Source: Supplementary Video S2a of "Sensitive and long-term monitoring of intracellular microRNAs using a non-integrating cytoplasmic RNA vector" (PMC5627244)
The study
The authors build fluorescent microRNA sensors on a non-integrating Sendai virus vector (SeVdp) that stays in the cytoplasm, and test whether they can follow microRNAs in living cells, including during cellular reprogramming.

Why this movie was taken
Mouse embryonic fibroblasts were co-infected with SeVdp(ABMN), carrying ASCL1, BRN2, MYT1L and NEUROD1 to induce conversion towards neurons, and the sensor SeVdp-124T. In the sensor, the EGFP gene carries four miR-124 target sites; miR-124 binding suppresses EGFP synthesis, so EGFP level is an inverse readout of miR-124. This file shows only the EGFP channel (green), in one wide-field time-lapse view. The reference protein Keima-Red, without target sites, and a scrambled-target control are in companion movies. The clock (apparently days:hours:min:s) runs from 0 to about 5 days 19.5 h over 54 frames, on average about 2.6 h apart; the time from infection to the first frame is not stated. Scale bar 100 µm.

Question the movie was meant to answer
Does EGFP signal from the miR-124 sensor change over time in these cells, and if so, when and in which cells or parts of cells?

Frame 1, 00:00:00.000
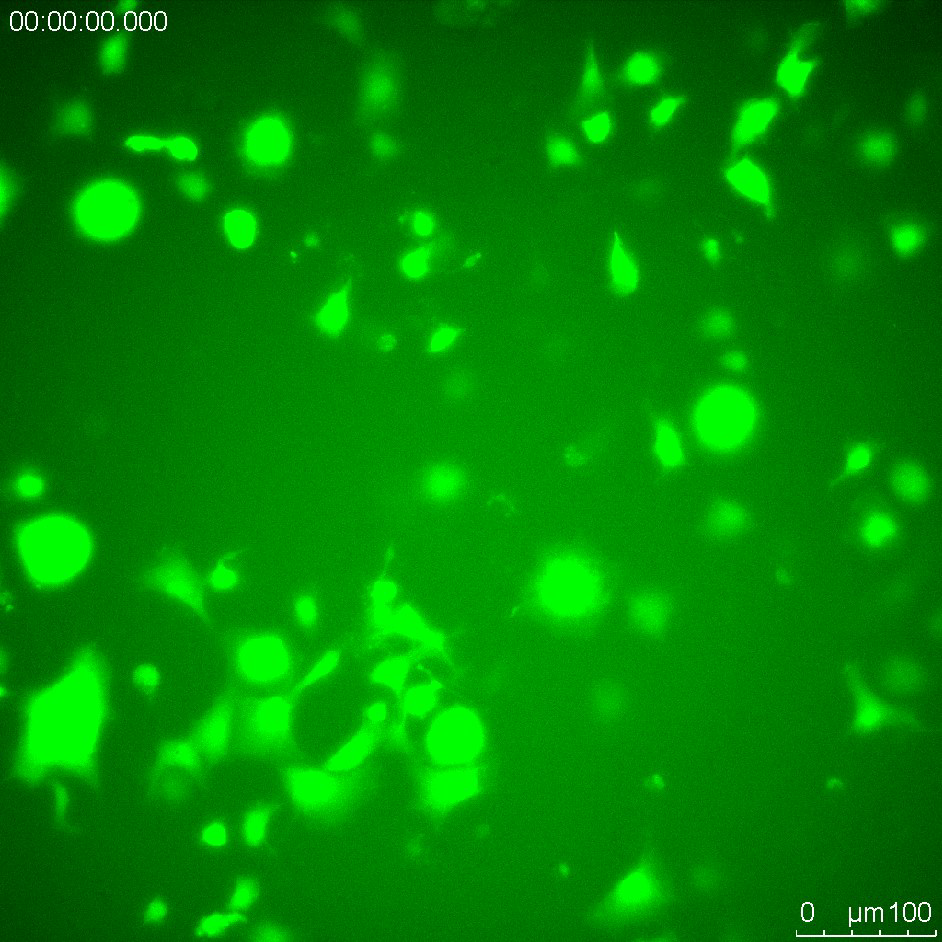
These are mouse embryonic fibroblasts carrying two Sendai virus vectors that replicate as RNA in the cytoplasm without integrating. One makes ASCL1, BRN2, MYT1L and NEUROD1, transcription factors that enter the nucleus and can push fibroblasts towards a neuronal programme. The other makes EGFP from an mRNA with four miR-124 sites. miR-124, a neuron-enriched microRNA, would guide Argonaute complexes to that mRNA and block EGFP synthesis. Because existing EGFP is stable, the signal should fall only as the protein is degraded or diluted, lagging behind miR-124. The movie asks whether, and in which cells, this happens.

At the start, many cells make abundant EGFP, so the vector is active and miR-124 is probably too low to silence it strongly. The brightest cells are saturated, which could hide early or partial repression. Dimmer cells may carry less vector, have some miR-124 or lie out of focus; this channel alone cannot tell.

The population is mixed: broad, spread fibroblast-like cells, small spindle or tapered cells with short processes, and large round cells up to about 50 µm across, perhaps detaching or stressed. Virus-driven cell fusion is unlikely to explain them, because SeVdp vectors are built without the fusion gene [PMC3504922]. No extended neurite network is visible, so neuronal conversion appears early or incomplete.

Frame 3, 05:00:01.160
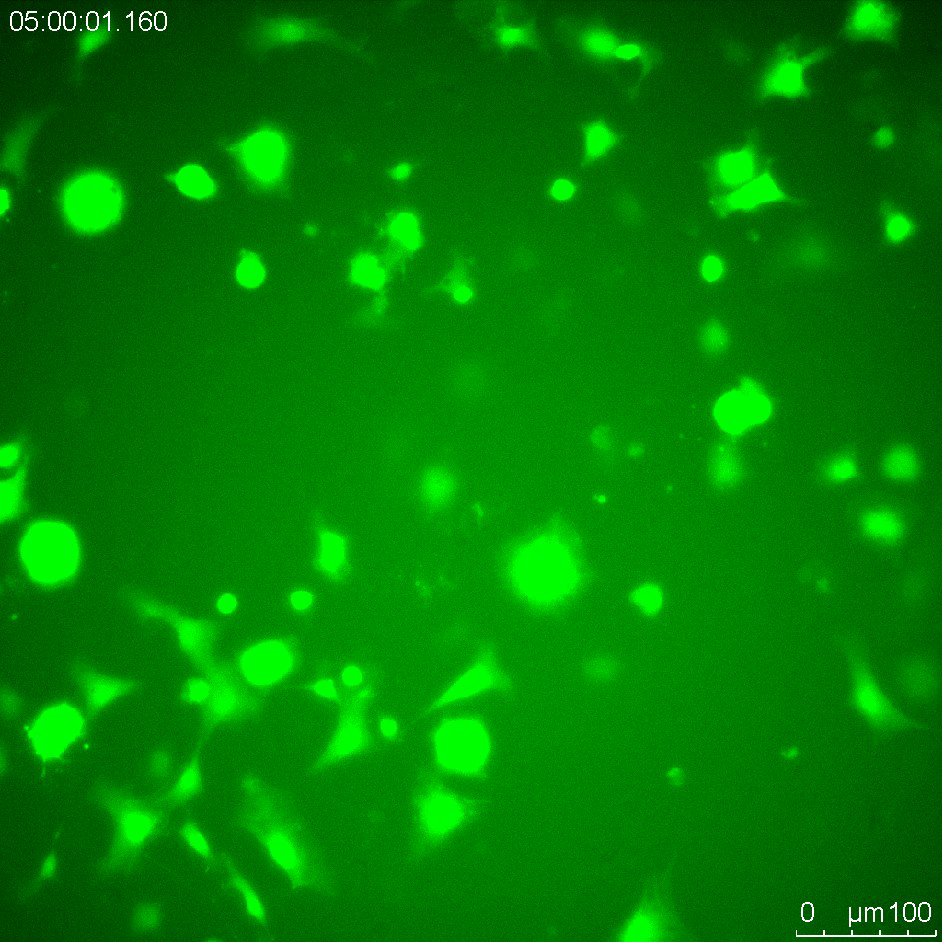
Over these five hours the cells change shape and position much more than sensor output. EGFP stays high in most of them, with many still saturated, so there is no clear sign of miR-124 repression. That fits both low miR-124 and the lag from stable EGFP.

The large spread cell at the edge of the lower cluster first smooths into an oval, then contracts from roughly 90 µm long to a compact body about 40 µm across, with fine projections and nearby specks. It has probably lost adhesion and pulled in on actomyosin tension, leaving retraction fibres or blebs; stress or early death is possible. Contraction also packs EGFP into a thicker body, so brightness alone would mislead.

Neighbouring fibroblast-like cells disperse and extend tapered processes, consistent with crawling and not specific to neurons. Several large round cells persist throughout, too long for ordinary mitotic rounding; one near the upper cells grows a pointed protrusion, so it is probably alive and attached.

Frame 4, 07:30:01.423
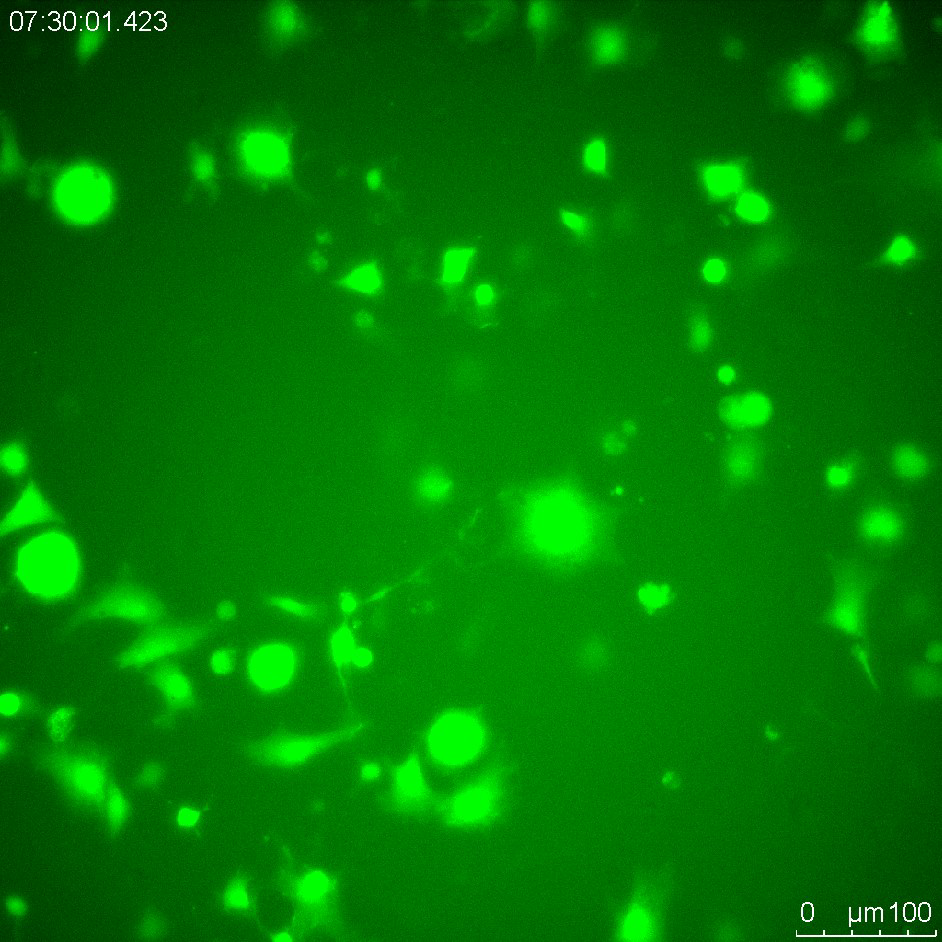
One cell loses its EGFP in a way that probably has nothing to do with miR-124. The cell that had contracted and grown fine projections is now a small, dim, granular body about 20 µm across in EGFP. The companion Keima-Red view of the same field still shows a bright, compact body there, so the cell has neither crawled away nor burst and lost all its soluble protein. EGFP has gone selectively within 2.5 h, whereas miR-124 only blocks new synthesis and should dim a cell gradually. A probable explanation is that the shrunken cell is dying or being engulfed and has turned acidic: low pH quenches GFP [PMC11864615], while Keima is acid-stable [PMC7279612].

Other cells keep strong EGFP, including the large round ones, so there is still no population-wide repression. Nearby, a compact cell now has a thin process reaching down to the tip of a spindle-shaped neighbour, and a faint, beaded strand of roughly 100 µm runs from beside it towards the large round cell. These could be early neurites, but crawling fibroblasts also leave thin tethers as they separate, and without a neuronal marker the shape does not settle it.

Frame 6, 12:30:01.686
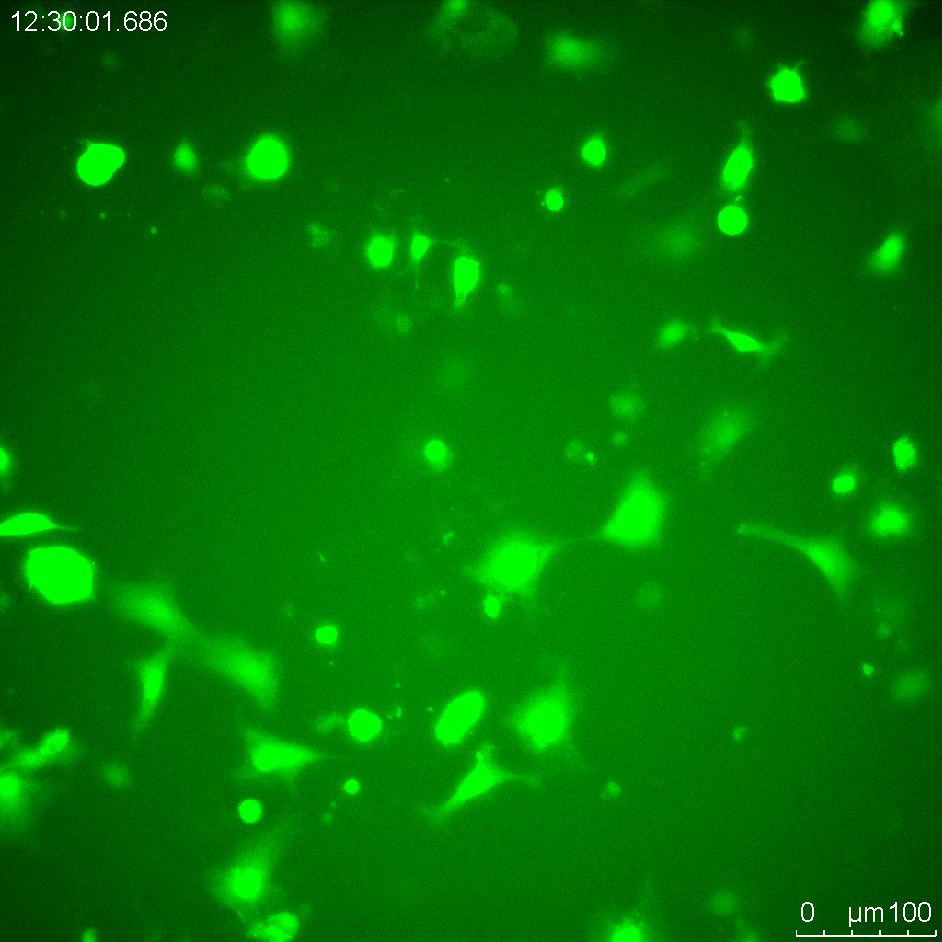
The cells are remodelling and moving without a clear, shared fall in sensor EGFP, so miR-124 repression is still not evident. The large hazy cell in the centre first becomes angular, and its place is then taken by two well-spread cells about 90 µm apart, joined by a thin strand. It may have divided, the strand being a late cytoplasmic bridge, or two overlapping cells may have crawled apart; nuclei are not marked. Both remain bright.

The beaded strand beside it has broken into specks, and its compact neighbour no longer shows the thin process, which favours transient tethers over stable neurites. A fibroblast-like cell to the right extends a curved process of roughly 70 µm, still ambiguous.

The large round cells diverge: one turns lobed and shrinks, another becomes polygonal with fine spikes, and one elongates. One in the lower left cluster loses its large bright body within 2.5 h, leaving two smaller bodies nearby that are both bright in the companion Keima-Red view but unequal in EGFP. Shrinkage and break-up of a dying cell is more likely than microRNA silencing.

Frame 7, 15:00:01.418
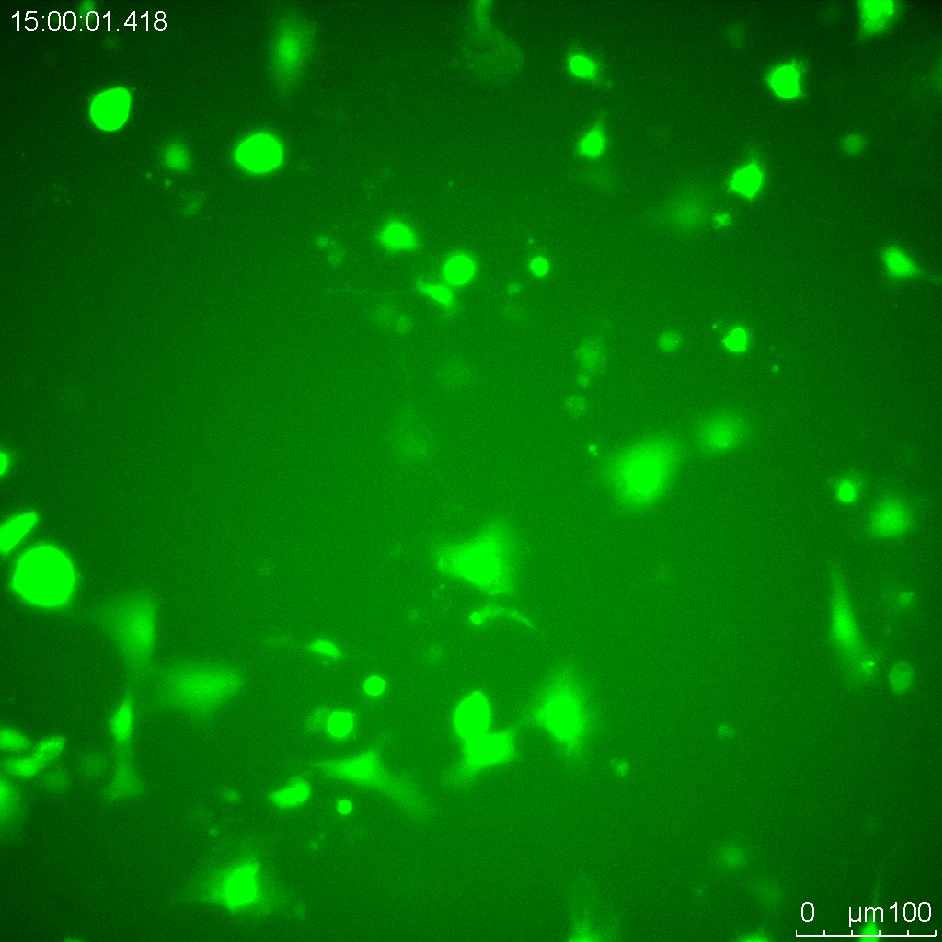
Attached cells are pulling apart and retracting processes, while sensor EGFP remains high in most intact cells, so this interval adds no evidence of miR-124 repression. The central pair moves from about 90 to 135 µm apart and the strand between them vanishes, as expected if a late cytoplasmic bridge was cut or a tether snapped; both cells stay bright.

The fibroblast-like cell to the right has lost its 70 µm curved process and become a straight spindle, and a two-ended cell above it has shrunk to a compact body with specks nearby. Such reversals within 2.5 h suggest crawling or stress rather than stable neurites. A small body below the central cell now has a thin tail, equally ambiguous.

The polygonal large cell is round again, so its shape was reversible. A round cell beside the upper-right spindle becomes a small, EGFP-dim fragment that is still bright in the companion Keima-Red view: a shrinking, dying cell that lost EGFP fluorescence selectively is likelier than lysis, and the change is too abrupt for silencing of a stable protein.

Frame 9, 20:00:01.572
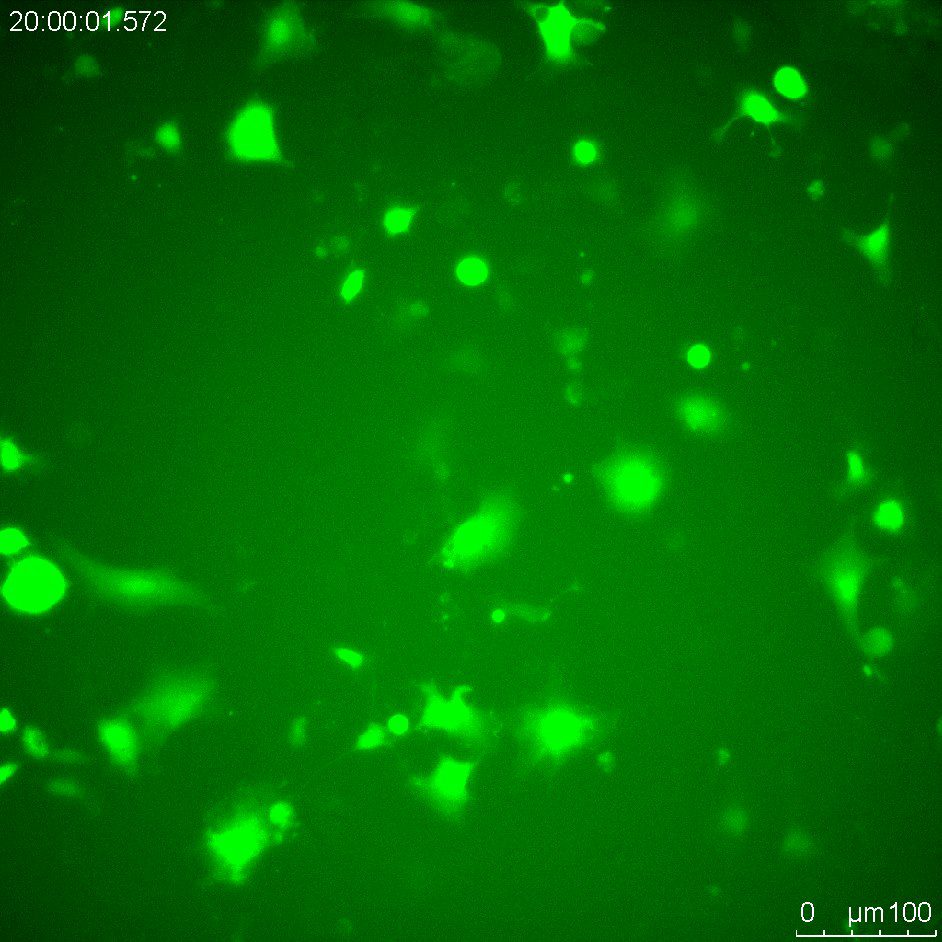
Many cells are actively rebuilding their adhesions and processes, while intact ones keep high sensor EGFP, so miR-124 repression is still not evident. One of the two large round cells at upper left becomes teardrop-shaped, then angular with a pointed corner, which supports a living cell re-spreading. Its round neighbour has lost nearly all EGFP by 17:30, yet the companion Keima-Red view shows its shrunken body still there and bright at 17:30 and 20:00. The loss is too abrupt for silencing of a stable protein and is not leakage either; EGFP quenching in an acidified, dying cell is more likely.

At upper right, a compact cell moves upward and by 20:00 extends several thin processes, some about 35 µm long with bulbous tips. This is among the more neuron-like shapes so far, but retraction fibres could look similar, and its EGFP remains bright. In the lower centre, a compact cell holds a faint process of roughly 55 µm through 17:30 and 20:00, outlasting many earlier tethers.

The lower-left cell draws back from a dim, granular skirt and is left ragged among small bodies, probably through retraction or blebbing; it too stays bright.

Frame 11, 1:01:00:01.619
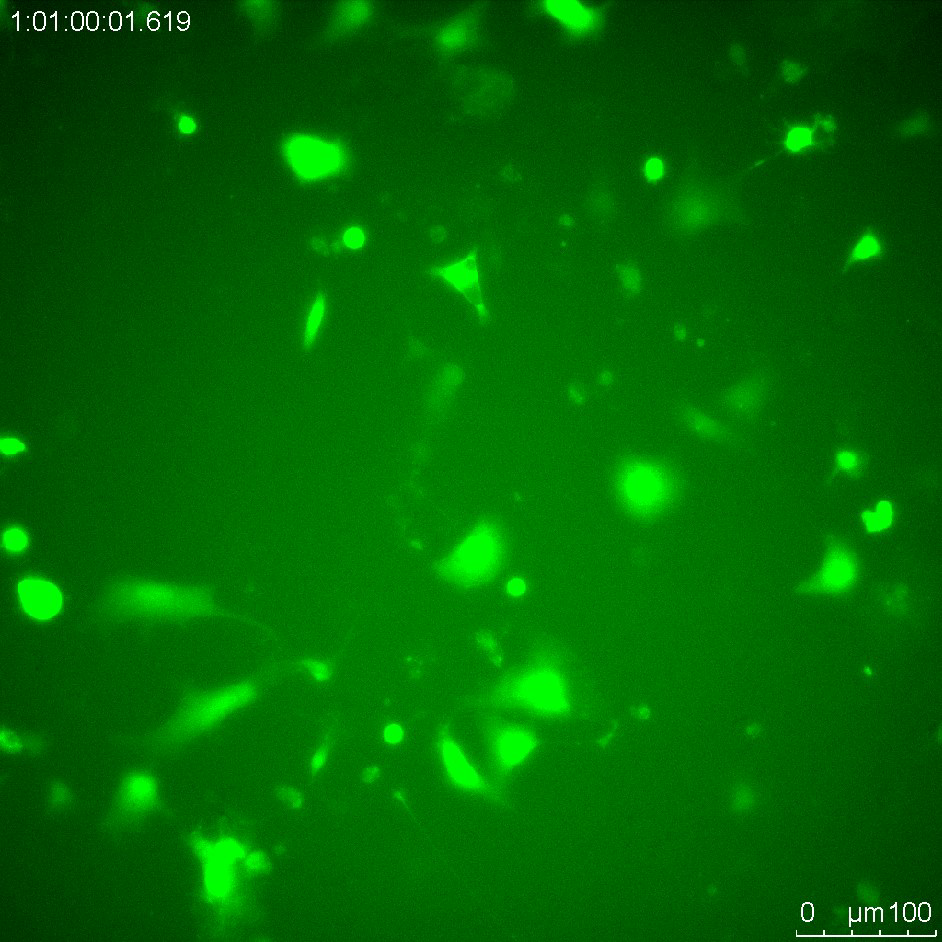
Attached cells keep cycling between rounded and spread shapes while most intact ones retain strong sensor EGFP, so population-wide miR-124 repression is still not visible. In the upper centre, a bright round cell grows a pointed corner by 22:30 and a three-armed shape by 25:00, so it was alive and re-spreading. Its angular neighbour does the reverse, rounding up and staying bright.

Process turnover remains fast. One lower-central cell extends a tail of roughly 70 µm by 22:30 that is gone by 25:00, and the lower-centre process I noted as longer-lasting has not persisted either. The upper-right branched cell swaps its several processes for one beaded process and short spikes, still ambiguous as a neurite.

A small compact cell at lower left dims over both intervals as it develops thin extensions towards neighbours. That is the pattern repression could give, but flattening would also dim it. A hazy cell right of centre gives way to two dimmer, elongated cells, through division or separation of overlapping cells.

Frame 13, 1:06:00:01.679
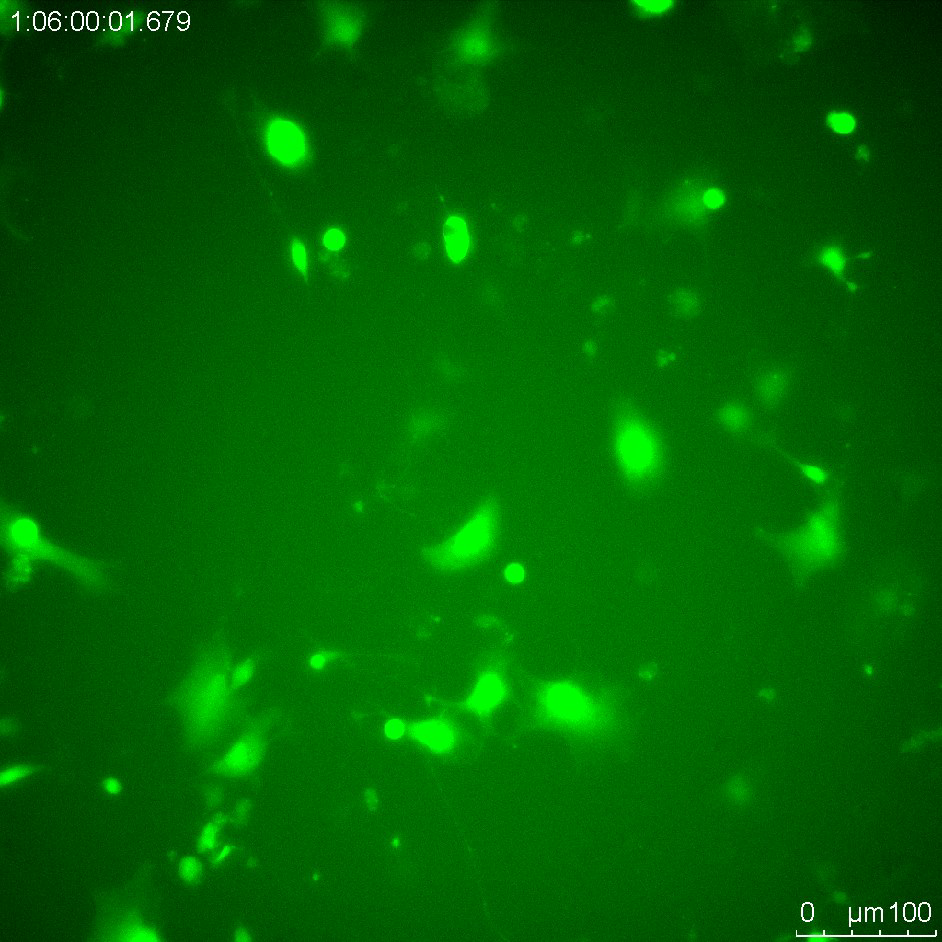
Process turnover and cell loss dominate this interval, while most surviving cells keep strong sensor EGFP, so miR-124 repression remains unproven. The small lower-left cell that had dimmed as it flattened is compact and bright again by 30:00, which favours thickness, not repression, as the cause of its earlier dimming.

A cell in the lower-central group shows a curved process by 27:30. By 30:00 a straighter, fainter strand of roughly 130 µm trails from it; its far end has barely moved while the body has shifted away, so it could be a stretched trailing fibre as readily as a neurite. The companion Keima-Red view shows it more strongly, so this process is longer and more continuous than EGFP suggests. The upper-right branched cell has already withdrawn its beaded process and rounded up by 27:30. The three-armed cell also rounds, with EGFP-free spaces that may be vacuoles.

The large round cell at the left edge persists to 27:30. By 30:00 only granular EGFP remains in its body, which is still bright in Keima-Red, so an acidified, dying cell is likelier than lysis. The ragged lower-left cell stretches, then leaves fragments, through break-up or crawling away.

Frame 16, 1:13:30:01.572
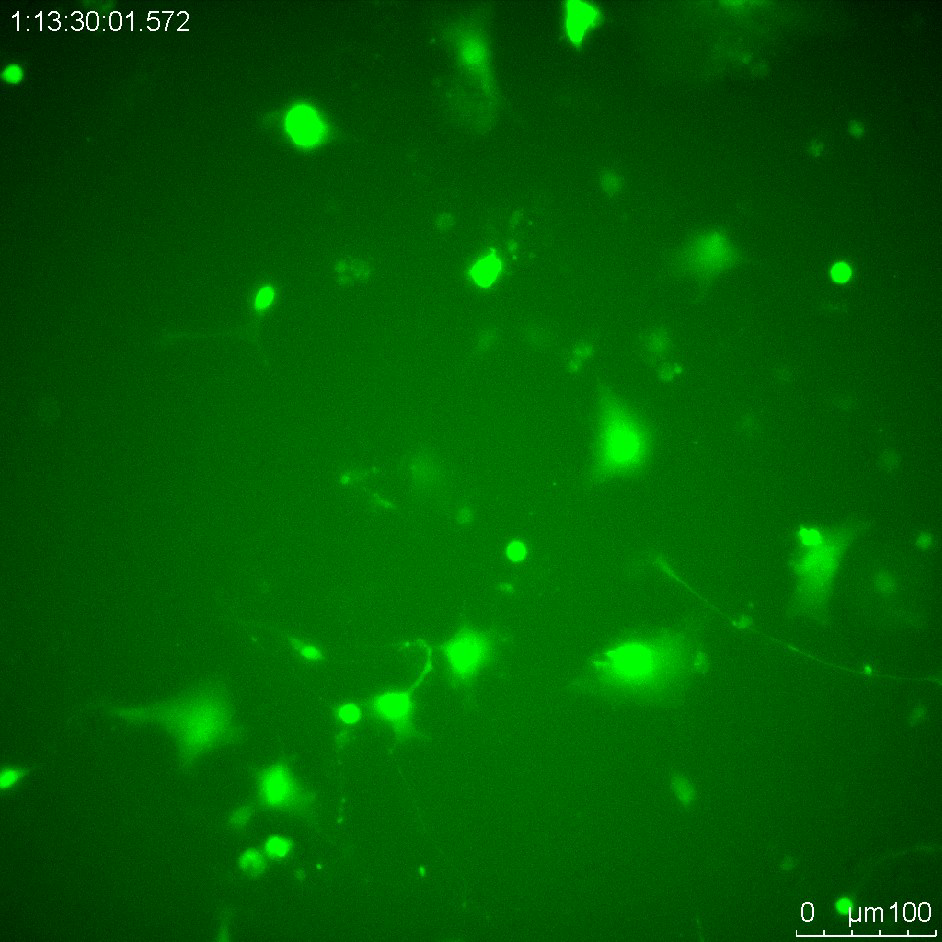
The strongest candidate neurite so far grows in from beyond the right edge. By 35:00 a thin, beaded process has entered the field, and by 37:30 about 225 µm of it is in view. Its slightly widened tip has advanced roughly 90 µm in 2.5 h, a rate plausible for an axonal growth cone. A trailing tether should keep a fixed far end, so advance favours active, probably microtubule-supported outgrowth. Its cell body is out of view, however, so neuronal identity and sensor level remain unknown.

A second candidate has its cell body in view: a small compact cell at upper left puts out a forked process of about 90 µm by 37:30, while the body stays bright. In the lower centre, two cells stretch, then compact; by 37:30 one sends out a hooked process of about 55 µm while its body stays bright. Process growth therefore occurs here without visible miR-124 repression. The upper-right branched cell, which bore two short bulbous processes at 30:00, rounds up by 35:00.

The crescent-shaped central cell leaves its place by 32:30, through migration or loss. Most intact cells retain strong EGFP.

